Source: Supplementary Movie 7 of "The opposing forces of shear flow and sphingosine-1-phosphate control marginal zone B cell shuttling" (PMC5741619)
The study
The authors place purified mouse splenic marginal zone B cells in coated flow chambers, apply shear flow, and test how integrin ligands, the blood lipid sphingosine-1-phosphate (S1P), its receptor S1PR3 and the regulator Arhgef6 affect adhesion and movement.

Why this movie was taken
It is one of eight movies comparing wild-type, Arhgef6-/-, S1pr3-/- and double-knockout cells, each without or with S1P. This one shows S1pr3-/- cells with S1P. In the matching experiment the chamber was coated with ICAM-1 (2.5 µg/ml), flow was 3 dyn/cm2 and S1P was 200 nM. Single panel, inverted wide-field microscope, 10x objective; grey round objects are cells, with no fluorescent marker described. Cells were tracked in ImageJ; coloured dots and lines appear to be the tracking overlay (tracked cells and their paths), with colours probably only telling cells apart. 240 frames; frame interval, scale and flow direction are not printed in the frames. Assays elsewhere in the paper ran about 30 min.

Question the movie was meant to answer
How do cells lacking S1PR3 move under shear flow when S1P is present?

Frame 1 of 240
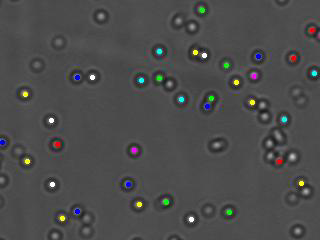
These are marginal zone B cells from mouse spleen, which normally live beside the marginal sinus, where blood drags on them. They hold on through integrins: here LFA-1 is the expected receptor for the ICAM-1 coating, linking the substrate to the actin cytoskeleton. On ICAM-1, T cells and marginal zone B cells are reported to crawl against the flow, which in the spleen would carry a marginal zone B cell toward the follicle (PMC10651737). S1P, abundant in blood, acts on these cells through G-protein-coupled receptors, chiefly S1PR1 and S1PR3, which can influence both integrins and actin. With S1PR3 deleted, the experiment asks whether S1P can still change how the cells hold and move under shear, perhaps through the remaining S1PR1.

At the start, the cells lie scattered over the ICAM-1, mostly compact and round, with several touching pairs and small clusters. A few look elongated, either because they have polarised or because two cells abut; at 10x, lamellipodia and uropods cannot be resolved. Many cells carry a tracking mark but none yet trails a path, so this frame gives only starting positions. The paler cells may be spread differently or lie slightly out of focus. Firm attachment, direction of movement and any response to S1P cannot yet be judged.

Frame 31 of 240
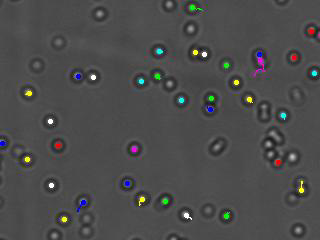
Most of these S1PR3-deficient cells are holding firm against the flow: about three quarters stay within a third of a cell diameter of where they started. No group is swept along together, so their integrin bonds, presumably LFA-1 on ICAM-1, are bearing the drag.

A minority crawl. The most mobile cell moves toward a neighbour, veers sideways, then turns again and ends up touching it. Another near the upper edge heads off to the side, and an untracked cell there separates from its partner. Such gradual, turning paths fit actin-driven crawling better than passive dragging, which should carry cells one way.

Twelve of 14 movers gain ground toward the upper edge, while sideways headings differ. The authors describe this genotype as migrating up the flow, and their companion movies drift the same way, so the shared heading is probably upstream, the sense in which ICAM-1 guides other lymphocytes.

One abrupt path at the far right is the tracker switching between touching cells. S1P's contribution, possibly through S1PR1, needs the no-S1P movie for comparison.

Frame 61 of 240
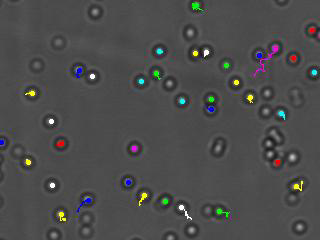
Crawling continues in a minority of these S1PR3-deficient cells, about a quarter as before, so S1P has not stopped movement. The most mobile cell works its way around the side of the neighbour it had touched, pauses there, then pulls free and moves on. Breaking that contact and continuing away suggests repeated making and releasing of adhesions, probably LFA-1 on ICAM-1, with actin driving the advance.

Elsewhere an untracked pair separates, one partner moving off while the other stays. Near the lower edge, another cell turns and comes into contact with a paler neighbour, and an untracked cell crawls into view from beyond that edge, heading upward.

Most movers again share the upward, probably upstream, component, while their sideways headings still differ and at least one untracked cell moves the opposite way. Because stationary neighbours rule out field drift, the bias belongs to the cells. Drag would push them the other way, so gaining ground upstream means they are pulling themselves along. S1PR1 may shape this response, but the movie alone cannot show it.

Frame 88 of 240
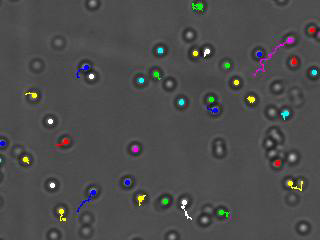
Crawling reaches cells that had been still, and the movers look more aligned. A cell on the left that had barely moved sets off, and two untracked cells near the cluster shift the same way. The most mobile cell, free of its neighbour, now takes a straighter course than its earlier zigzag, so contact with other cells may have been deflecting it. An untracked cell near the lower edge advances steadily until it touches a pair, while another cell works around its neighbour.

The common course is now diagonal: of 16 movers, 11 gain ground upward, probably upstream, and 11 also go rightward, so a sideways lean has been added to the earlier bias. It is not universal: a few cells shift left, one partly retraces its path, and many remain anchored, so adhesion is still strong. Movers starting at different times suggest that each cell polarises on its own, probably by actin-driven turnover of LFA-1-ICAM-1 bonds, with shear biasing the heading against the flow.

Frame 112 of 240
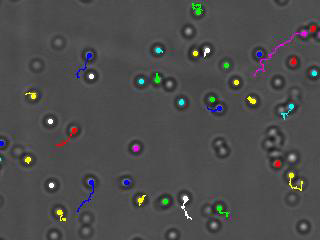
The mobile S1PR3-deficient cells keep crawling in short steps with pauses between, which fits cycles of actin-driven advance and adhesion release, probably at LFA-1-ICAM-1 bonds. The longest traveller continues along its diagonal course until it reaches a cell near the right edge and stalls there. On the left, a cell that had been working around its neighbour pulls clear of it, so cell contacts are delaying crawling without permanently trapping these cells.

One right-hand cell advances while its untracked partner shifts the same way and stays in contact, perhaps following or being pulled. An untracked pair near the centre pivots as its lower member moves.

Upward movement, probably upstream, stays prominent in 12 of 15 movers, and the rightward lean persists more weakly. The cell at the top edge and an untracked cell at the bottom move downward, and many cells remain anchored. Shear may therefore bias heading without dictating it; S1P's contribution still needs the matching control.

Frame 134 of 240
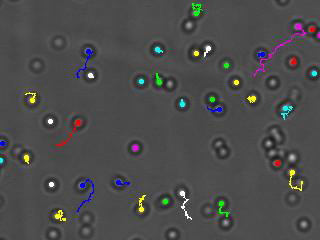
Individual S1PR3-deficient cells can override the flow's guidance: some turn sharply or double back while anchored neighbours stay put. The long-distance traveller, stalled against a cell near the right edge, backs off to the left and upward. A cell at lower left, touching nothing, slows, hooks round and heads left, so contact is not needed for a turn. Its neighbour starts leftward, and another cell beyond it moves downward.

Steady drag should not turn cells in different directions, so these turns favour active crawling. Probably the actin-rich front collapses or shifts and new LFA-1-ICAM-1 bonds form on another side.

The rightward lean has gone and upward progress is slower, though seven of 12 movers still make some. One left-hand cell continues up and right after a pause, and an untracked cell near the bottom shifts right beneath a tracked one. At the top, two cells approach each other and meet. These cells can therefore move with S1P present but hold direction poorly. Wild-type cells in the companion movies also turn often, so losing S1PR3 need not be the cause.

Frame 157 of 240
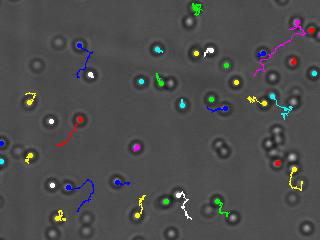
The S1PR3-deficient cells keep moving in opposite directions under the same flow, which strengthens the case for self-driven crawling. Near the right cluster, a cell that had mostly jittered in place sets off rightward and then pauses. A second cell then leaves the partner it had overlapped and crawls left and upward until it lies beside the first. Long rest followed by a short run suggests intermittent polarisation, probably when actin-driven protrusion at one side outpaces holding by LFA-1 on ICAM-1.

The longest traveller goes left, then turns back up and right, so its earlier reversal was not a lasting change of course. The lower-left hooking cell keeps heading left and stops just short of an anchored neighbour. A pair near the bottom separates as its members go opposite ways.

Many cells remain fixed, so adhesion persists. The shared heading is weak now: 11 of 17 movers gain ground upward, probably upstream, but six go down and sideways headings are split. Shear is therefore one influence among several on these cells' polarity.

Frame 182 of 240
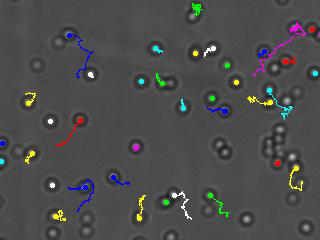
The S1PR3-deficient cells still switch between resting and running, each on its own schedule. The lower-left hooking cell lingers beside its anchored neighbour, then reverses and crawls back right along much of its own path. That is a clear reversal under steady flow, probably a new actin-rich front forming at its former rear. A neighbour need not repel, though: the upper-left crawler climbs, pauses, then turns left and meets a paler cell, and a long-stationary cell near the right edge finally runs left toward an untracked cell that has moved up to it.

Near the bottom, the separating pair keeps diverging, one up and left, the other rightward. Eleven of 16 movers gain ground upward, probably upstream, while leftward and rightward headings are about even, so the shear bias is partial but has not gone. The longest traveller only jitters beside its neighbour. Many cells remain fixed, so adhesion, presumably LFA-1 on ICAM-1, still outlasts the drag.

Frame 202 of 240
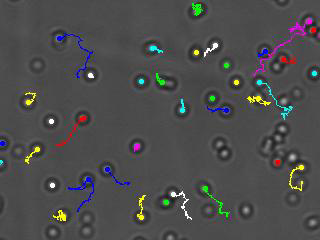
The S1PR3-deficient cells are again moving mostly upward, probably upstream, while their sideways headings split. One runner in the right-hand group steadily reverses, crawling left along its earlier path, while the cell above it continues up and then bends left. Close neighbours under the same flow thus make separate turns, as expected if each repolarises its own actin front and shifts its LFA-1-ICAM-1 bonds.

The longest traveller ends its pause with a late, short run up and right into contact with a neighbour. The upper-left crawler keeps going left until it overlaps the paler cell it had met, whereas the bottom upward mover leaves its pale partner further behind. The lower-left hooking cell continues up and right.

Eleven of 13 movers gain ground upward, so the upstream bias returns strongly even though individual cells turn and double back. Shear seems to tilt the odds of each new heading without fixing it. Many cells still hold fast. At the top edge, a paired cell's partner is no longer distinct; overlap or detachment could explain this.

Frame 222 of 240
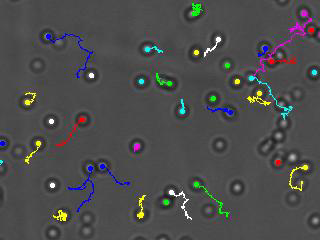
One S1PR3-deficient cell probably loses its grip while the others continue to crawl. The lower member of the untracked central pair is in place at frame 212 and gone at frame 213, while its partner stays put. No crawler moves that fast, so its integrin bonds probably failed and flow swept it away, although its exit is not seen. The contrast supports reading the slow, turning paths as active crawling rather than gradual slippage.

The upward, probably upstream, bias persists in 12 of 15 movers: an untracked cell near the bottom climbs steadily up and left, and the longest traveller pulls free of its neighbour the same way. The upper-left crawler clears the pale cell it overlapped, so that contact did not hold it. The lower-left hooking cell and the cell above it converge nearly to contact.

The top-edge cell is elongated again, favouring overlap over detachment of its partner. In the central oblong pair, the mark jumps between cells, a tracking switch; the right-hand runner's apparent passage past its partner is probably another.

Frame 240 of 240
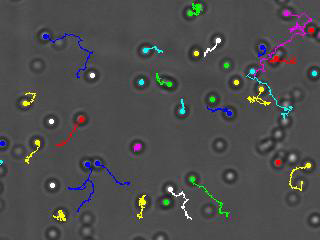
The S1PR3-deficient cells end the movie still firmly attached and, in part, still crawling: all nine clear movers gain ground upward, probably upstream, most of them up and left. The untracked cell near the bottom keeps climbing, having earlier wandered rightward along the lower edge. Another reverses and goes back up along its path, quickly and then more slowly, as expected if its actin front re-forms on the opposite side. The longest traveller continues left. The former hooking cell and its neighbour drift the same way and close to apparent contact, while the right-group runner goes left briefly, then turns back up and right.

At the top edge, two cells are distinct again, which supports overlap, not detachment, for the missing partner. The right-hand runner and its partner now overlap, so its track there is unreliable.

With S1P present, cells lacking S1PR3 thus resist shear and crawl with a partial upstream bias. The same genotype filmed without S1P shows a similar bias, whereas wild-type cells with S1P show a weaker one. These single fields therefore fit S1PR3 being the receptor through which S1P restrains upstream crawling, but do not prove it.

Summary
Marginal zone B cells resist shear through integrins, here probably LFA-1 on ICAM-1, and crawl when actin advances the front while adhesions release behind it. Times are frame numbers because the interval is not given. At frame 1 the S1PR3-deficient cells were scattered and mostly compact. By frame 31 most held their places and about a quarter crawled along turning paths; a similar share moved through frame 88, each cell starting on its own schedule. The longest traveller ran diagonally until it stalled beside another cell around frame 112.

By frame 134 several cells had turned sharply or doubled back, and progress upward slowed. Through frames 157-202 they alternated rests and runs, and the upward tendency, weakest around frames 134-182, strengthened again while sideways headings stayed mixed. One untracked cell vanished between frames 212 and 213, probably swept off after its adhesions failed. At frame 240 many cells were still anchored, and every clear mover was gaining ground upward. Stationary neighbours rule out field drift. The slow reversals favour active crawling, although the molecules driving it are inferred.

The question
With S1P present, S1PR3-deficient cells mostly stay attached under shear, and a substantial subset crawls intermittently with a partial bias upward. Among the cells that ended about a diameter or more from their start, 18 of 21 had moved up the field. This is probably upstream: the authors describe these cells as migrating up the flow, and all five companion movies examined drift the same way. Marginal zone B cells are reported to crawl upstream on ICAM-1 (PMC10651737).

S1P does not visibly blunt this behaviour without S1PR3. Net upward progress as a fraction of path length in moving cells was 0.32 here and 0.30 in the same genotype without S1P, whereas in wild type it was 0.23 without S1P and 0.11 with it. This agrees with the authors' statement that S1P leaves S1pr3-/- migration unaffected but makes wild-type migration less effective. So S1P's restraint on upstream crawling probably acts through S1PR3, and S1PR1 alone does not reproduce it here. Each condition is one field and the differences are close to the cell-to-cell error, so pooled experiments are needed. Flow direction is inferred, and speeds need the scale and interval.

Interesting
1. Cells reverse or turn sharply under presumably constant flow (frames 112-134, 157-182 and 182-202), yet most still gain ground upstream. Their front may be easily reset, with shear tilting the odds of each new heading without fixing it. I am fairly sure of the reversals, but not of the mechanism. Wild-type cells turn about as much in the companion movies, so S1PR3 loss is not needed for it. Imaging F-actin and LFA-1 at high magnification while flow direction is switched would test this.

2. Neighbours delay crawlers without trapping them: the longest traveller stalls (frame 112), backs off (134), touches again (202) and leaves (222). Homotypic adhesion, physical obstruction or local flow shielding could explain it; coincidence remains possible. Comparing pause rates at contacts, at lower cell density and with integrins blocked would help.

3. Some cells hardly move throughout, while others under the same flow travel several diameters. They may differ in integrin activation, S1PR1 level or viability. The difference is clear, but its cause is unknown. Tracking every cell alongside viability and activated-LFA-1 stains, then adding an S1PR1 antagonist, would separate these explanations.

